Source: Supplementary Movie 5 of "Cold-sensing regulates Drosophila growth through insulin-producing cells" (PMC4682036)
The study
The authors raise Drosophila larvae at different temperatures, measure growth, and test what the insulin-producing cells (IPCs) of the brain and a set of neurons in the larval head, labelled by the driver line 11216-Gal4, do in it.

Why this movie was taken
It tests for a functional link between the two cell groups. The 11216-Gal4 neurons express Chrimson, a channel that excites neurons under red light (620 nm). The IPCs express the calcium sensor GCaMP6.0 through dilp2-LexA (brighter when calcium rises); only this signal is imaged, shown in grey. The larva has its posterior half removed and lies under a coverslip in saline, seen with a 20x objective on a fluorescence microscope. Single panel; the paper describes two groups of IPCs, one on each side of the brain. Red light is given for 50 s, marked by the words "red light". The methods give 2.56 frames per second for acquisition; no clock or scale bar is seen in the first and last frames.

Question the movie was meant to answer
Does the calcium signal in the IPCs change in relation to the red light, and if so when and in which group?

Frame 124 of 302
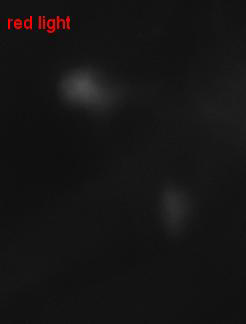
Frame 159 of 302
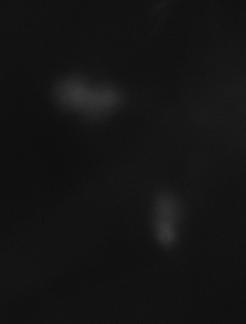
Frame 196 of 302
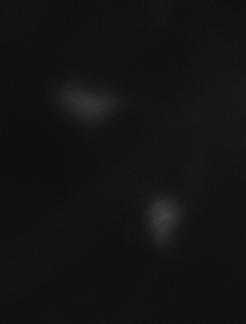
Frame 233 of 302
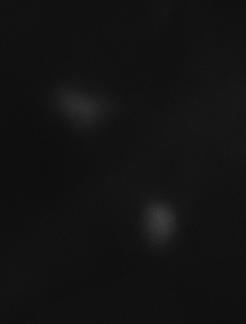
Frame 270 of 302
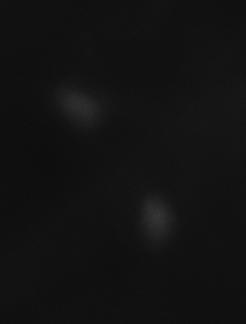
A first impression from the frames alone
IPC bouts may recur about every 12 to 14 s in both groups, with different cells carrying each bout. The onset times in the notes, measured from light-off, are about -14, -1 and +11 s in the first group (outer end, inner end, middle). In the second group they are about +3.5, +16 and +30 s (outer end, inner end, middle), then about +51 s. The first intervals are therefore about 13, 12, 12.5 and 14 s, and the last is longer, about 21 s. The sheets support a different active part each time: first group outer end in frame 124, inner end added in 142; second group outer tip in 159, inner end in 184, middle in 233. Inference: a slow rhythm may be gating the IPCs, with a different subset answering each cycle, rather than one smooth response to the light. A shared peptide or circuit oscillator, or slow intrinsic bursting with mutual inhibition, could do this. There are few intervals, picked by eye, and the second step of the first rise at about 41 s fits only if it belongs to the same bout.

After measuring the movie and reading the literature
Insulin cells fire in staggered, multi-step bouts
In one fly larva whose cold-sensing neurons were switched on with light, the two insulin-cell clusters brightened in several staggered bouts, but whether the bouts are evenly spaced depends on one disputed step, so a 12 to 14 second rhythm is not shown.

The test that matters most cannot be run here: single cells, in several larvae, with a baseline before the light. This is one larva with about three lit frames before the red-light label. A 12 to 14 s rhythm is therefore neither shown nor excluded.

What is seen is staggered brightening. Group 1 rises at about -13.5 s from light-off, takes a steeper step at -8.2 s, then brightens at its inner end (-1.6 s) and middle (+11 s). Group 2 stays quiet through the light and rises at about +3, +15, +30 and +50 s. An automatic count gives one large peak in group 1 and three in group 2, against none in the four groups of the no-Chrimson and warming movies. Movement before the eight onsets is no greater than at random times (p 0.40), though it is high before three of the later ones.

Whether the bouts are regular turns on one step. With all eight onsets, the six intervals (5.3 to 19.6 s) look random once a short dead time is allowed (p 0.18-0.44; 0.034 without it), and no period stands out (p 0.38-0.72). If the -8.2 s step is counted as part of the first bout, as the first reader did, evenness is better than chance (p 0.004-0.04), though the period search is not significant (p 0.06-0.21); leaving out the last bout too strengthens both (p 0.001-0.012 and 0.014-0.054). That step is the steepest rise in the movie, so dropping it is hard to defend, but its place overlaps the first rise (r 0.63) and it may be the same cells. One phase shared by both groups fits badly with all onsets (p 0.95-0.98).

'Different cells each time' is clear for two of eight onsets: the inner end of group 1 and the tip of group 2. For the second and third bouts of group 2 the overlap (r 0.89) decides nothing, since neighbours 5 px apart, or the whole group, would give the same value.

The simplest account is unsynchronised responses to a common drive. The drive, the cells and any inhibition between groups are inferred. The paper's Figure 4e already plots the several peaks and its legend calls the sides asynchronous; its control, Supplementary Figure 18, is flat apart from decline. Adult insulin cells are known to differ in onset and to be only partly synchronous (PMC11893105). What remains new is the order of parts within the groups, in a single larva.

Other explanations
1) Slow recurrence of about 12-15 s within each group, lengthening as drive fades: about 18%. For: merged-onset tests above. Against: needs the steepest rise to be dropped after the fact; p crosses 0.05 with about 0.8 s onset jitter (merged, dead time 5 s: period p 0.06-0.36); last interval 19.6 s.
2) One oscillator with a common phase gating both groups: about 3%. Against: p 0.95-0.98 with all onsets; not rerun with the merged set.
3) Movement or focus: about 5% for the whole pattern. Against: movement before the 8 onsets is ordinary (2.06 against 1.98 px/frame at random times, p 0.40), and the largest jerk (frame 87) gives no bout. For: the values before +11, +30 and +50 are high (2.84, 3.79, 3.01).
4) Mutual inhibition: untested; group 1 is still raised while group 2 starts, weakly against.
5) Spontaneous activity: cannot be excluded inside this movie for want of baseline; the control movie (0 events) and the paper's n=7 argue against it.

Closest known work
PMC4682036 (source, opened in passages): same movie, prints the asynchronous, multi-peaked group traces. 
PMC11893105 (opened in passages), nearest outside paper: adult IPCs, patch clamp and multi-cell calcium imaging; onset and duration of responses to activated modulatory neurons differ between IPCs, only some cells are synchronous, and bursts give longer calcium rises. Same: asynchronous subsets. Differs: adult, resolved cells, modulatory neurons.
PMC11778929 (opened in passages): adult IPCs fire less burst-like than DH44 neurons.
PMC4447355 (opened in passages): larval explants, CCHa2 raises IPC calcium.
PMC5055474 (opened by word search): nothing on oscillation found.
Barber 2016, 2021 and Oh 2019 are cited there; not opened.
Left as new: only the part-by-part order of onsets in one larva; the rhythm is not established.

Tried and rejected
Withdrawn from my first report: that bouts 2 and 3 of group 2 come from the same subset; the overlap test cannot separate that from neighbouring cells 5 px apart or the whole group. Also withdrawn: 'not supported' for the rhythm, since the merged-onset tests, now run, partly favour regularity. Motion-corrected NMF traded signal with movement and was not used. The thirds traces stretch with the glowing outline and missed the inner end. Difference images registered by the other group carry residual shift. The summed-signal detector found 2 main onsets per group plus the doubtful +54 event, so half the onsets are hand-combined, not blind. Positive control: a simulated 13 s clock with 1 s jitter and 3 + 4 onsets is found in 87% of runs.

